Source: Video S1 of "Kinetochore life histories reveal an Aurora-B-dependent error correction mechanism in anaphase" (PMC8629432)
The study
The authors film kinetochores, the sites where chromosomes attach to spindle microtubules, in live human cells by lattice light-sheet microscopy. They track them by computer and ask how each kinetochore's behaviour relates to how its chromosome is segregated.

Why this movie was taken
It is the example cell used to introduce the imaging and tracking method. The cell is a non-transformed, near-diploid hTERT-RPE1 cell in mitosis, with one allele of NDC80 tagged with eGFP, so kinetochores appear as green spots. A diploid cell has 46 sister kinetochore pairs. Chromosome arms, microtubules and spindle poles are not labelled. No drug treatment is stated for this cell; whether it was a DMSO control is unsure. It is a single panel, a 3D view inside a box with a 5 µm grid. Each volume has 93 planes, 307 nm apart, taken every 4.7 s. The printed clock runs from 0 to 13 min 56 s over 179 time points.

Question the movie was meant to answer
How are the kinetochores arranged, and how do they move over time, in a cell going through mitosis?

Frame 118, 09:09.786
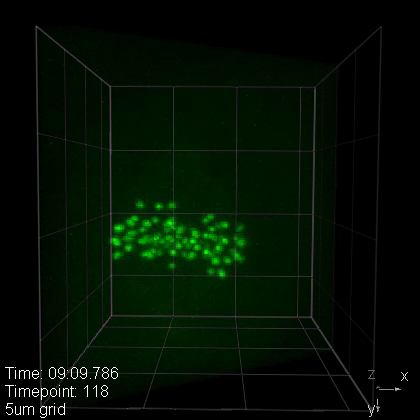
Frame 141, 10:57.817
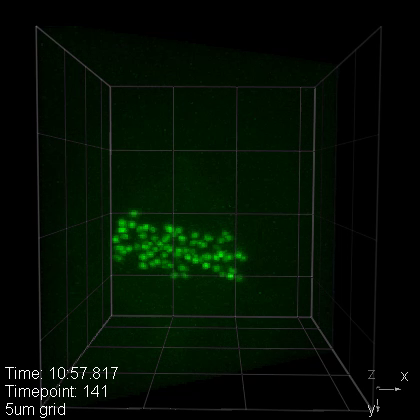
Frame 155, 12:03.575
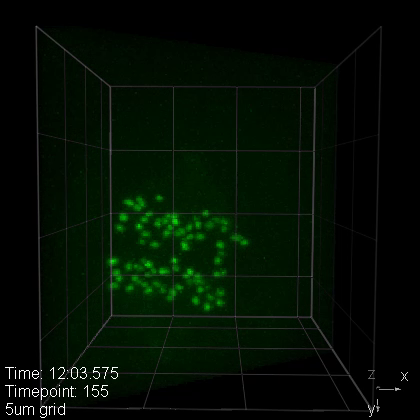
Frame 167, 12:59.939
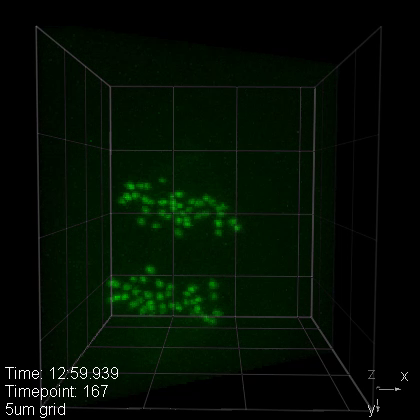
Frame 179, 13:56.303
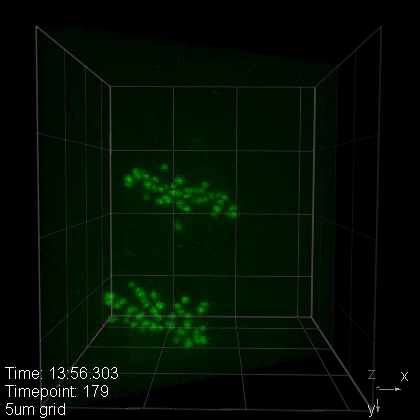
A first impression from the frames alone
A straggler stalls for about 25 s, then catches up faster than its set moves. In the frames a kinetochore hardly moves from about 12:17 to 12:41, projects from the equatorial edge at 12:41-13:04, and is back among its neighbours by frame 173. The earlier notes estimate about 3.5 µm/min during catch-up, more than twice the set's speed. Simply resuming normal pulling would leave it at a constant distance behind, so a faster approach suggests release of a stored opposing load or a change in attachment (inference). Error correction during anaphase is known in human cells, but its molecular agents are not visible here.

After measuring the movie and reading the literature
A late chromosome pauses, then catches up
As one human cell pulls its chromosomes apart, one falls behind, stands still for about 40 seconds and then moves roughly two to three times as fast as its group until it rejoins them, a behaviour the source paper already labels and studies.

First, what could not be tested. The movie gives one projected view, without depth, microtubules or Aurora B, and no inhibitor-treated movie was among the files. So the cause of this event cannot be told.

The event itself is real, for one kinetochore in one cell. In early anaphase it stops at the equatorial edge of the lower set while the set moves on, stands alone in the gap, then runs down and rejoins it. It does not move in frames 156-164 (-0.01 px/frame, CI -0.22 to 0.19), about 38 s rather than 25 s. In frames 164-173 it moves at 3.06 px/frame (CI 2.76-3.38), roughly 2.4 µm/min on an approximate scale. None of 18 tracked set mates was as fast then. Its lag grows from 9 to 25 px and falls to 11, then reopens to 17 in the crowd at frame 178, where the track is least certain. Drift is excluded.

The reader argued that catching up implies release of a stored load. That does not follow. Over all anaphase, 3 of 115 tracks were faster, and a set median includes kinetochores that pause, as a pair plotted from this cell does. Resuming ordinary pulling may be enough. Several measurements go against that reading: the faster tracks are earlier and partly ambiguous; in one other movie the marked kinetochores exceed even the peak median speed of their sets; and the spot dims at restart as only 2 of 50 others do. It is not stretched along the axis, but most corrected lazy kinetochores are not stretched either. I put ordinary resumption at about 60% and merotelic correction at about 28%.

All three other movies show lag and return, but only two clearly while the set is still moving, and all were chosen to show lagging.

The source paper already has it. Figure 1A points to this very kinetochore as 'Transiently lagging'. Figures 2C, 4A, 4E and 5A show the same lag and return elsewhere; Figure 5 tests Aurora B inhibition; Figure 7H draws a correction model. Figure 3E finds no significant relation between anaphase speed and maximum laziness, close to the test the reader proposed, though for whole-anaphase speed. A later review calls most laggards transient and leaves the mechanism open.

What is left is a speed for the return phase alone, a detail. A true observation, already reported: low score.

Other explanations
1. Merotelic attachment resolving, by loss of wrong-pole microtubules or release of load: about 28%. FOR: abrupt restart; burst at the top of the range; 7x7 intensity falls to 0.75 at restart, as in only 2 of 50 other spots; the paper shows stretch and recoil and draws this path in its working model, Fig. 7H. AGAINST: no stretch along the spindle axis in 11 frames measured (sy 2.0-3.0 px vs 10-90% range 1.9-3.3), though 86% of unstretched lazy kinetochores are also corrected, so lack of stretch is weak evidence. Dimming could be depth or an overlapping spot.
2. Continued metaphase-like oscillation as the reason for the pause: compatible with the best account. FOR: ~38 s stall against a 35-40 s half period. AGAINST: one event; no full cycle seen in this kinetochore.
3. Snagged arm or unresolved sister linkage: about 7%. Untested; arms are unlabelled.
4. Perspective or projection making most of the speed change: about 3%. By my estimate 1 µm of depth shifts the spot about 2 px, so 27 px would need over 10 µm; it may inflate the speed somewhat.
5. Identity swap: about 2%, by isolation in frames 163-168.

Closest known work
Nearest: PMC8629432 (source, opened): the same kinetochore labelled, and the same lag and return quantified across cells. Left over: a speed for the return phase alone, not found in the passages read; a measurement detail rather than a finding.
PMC10082326 (review, opened): most laggards are transient and resume poleward motion; sets out both mechanisms. No burst speed per kinetochore in the passages read.
PMC12935310 (opened): transient reversals in RPE1 anaphase, and a weak correlation of anaphase speed with onset time; says the effect of reversals on segregation is unknown. Population data, not this event.
PMC5966435 (opened): RPE1 sister separation 3.63 µm/min in controls, about 1.8 per side if split equally (my arithmetic), below the 2.4 here.
PMC8668953 (opened): commentary on the source.
PMC6680117 (abstract only): post-metaphase correction in mouse eggs.

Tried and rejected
The first speed control counted static grid lines as kinetochores (set medians near 0.6 px/frame); redone with 31 grid-like tracks removed. Tracking before frame 150 jumped identity and was not used, so the sister is not proven. The laziness score in a check (peak 1.72) is contaminated the same way and should not be set against the paper's 1.93 threshold. Drift, repeated frames and axial stretch were tested and not found. Positive control: the speed measure recovers lag and return of author-marked kinetochores in 3 movies; frames of other2 before about 66 were disregarded because the two sides are not yet separable. The 3 faster tracks were inspected and look plausible but are not free of link errors.

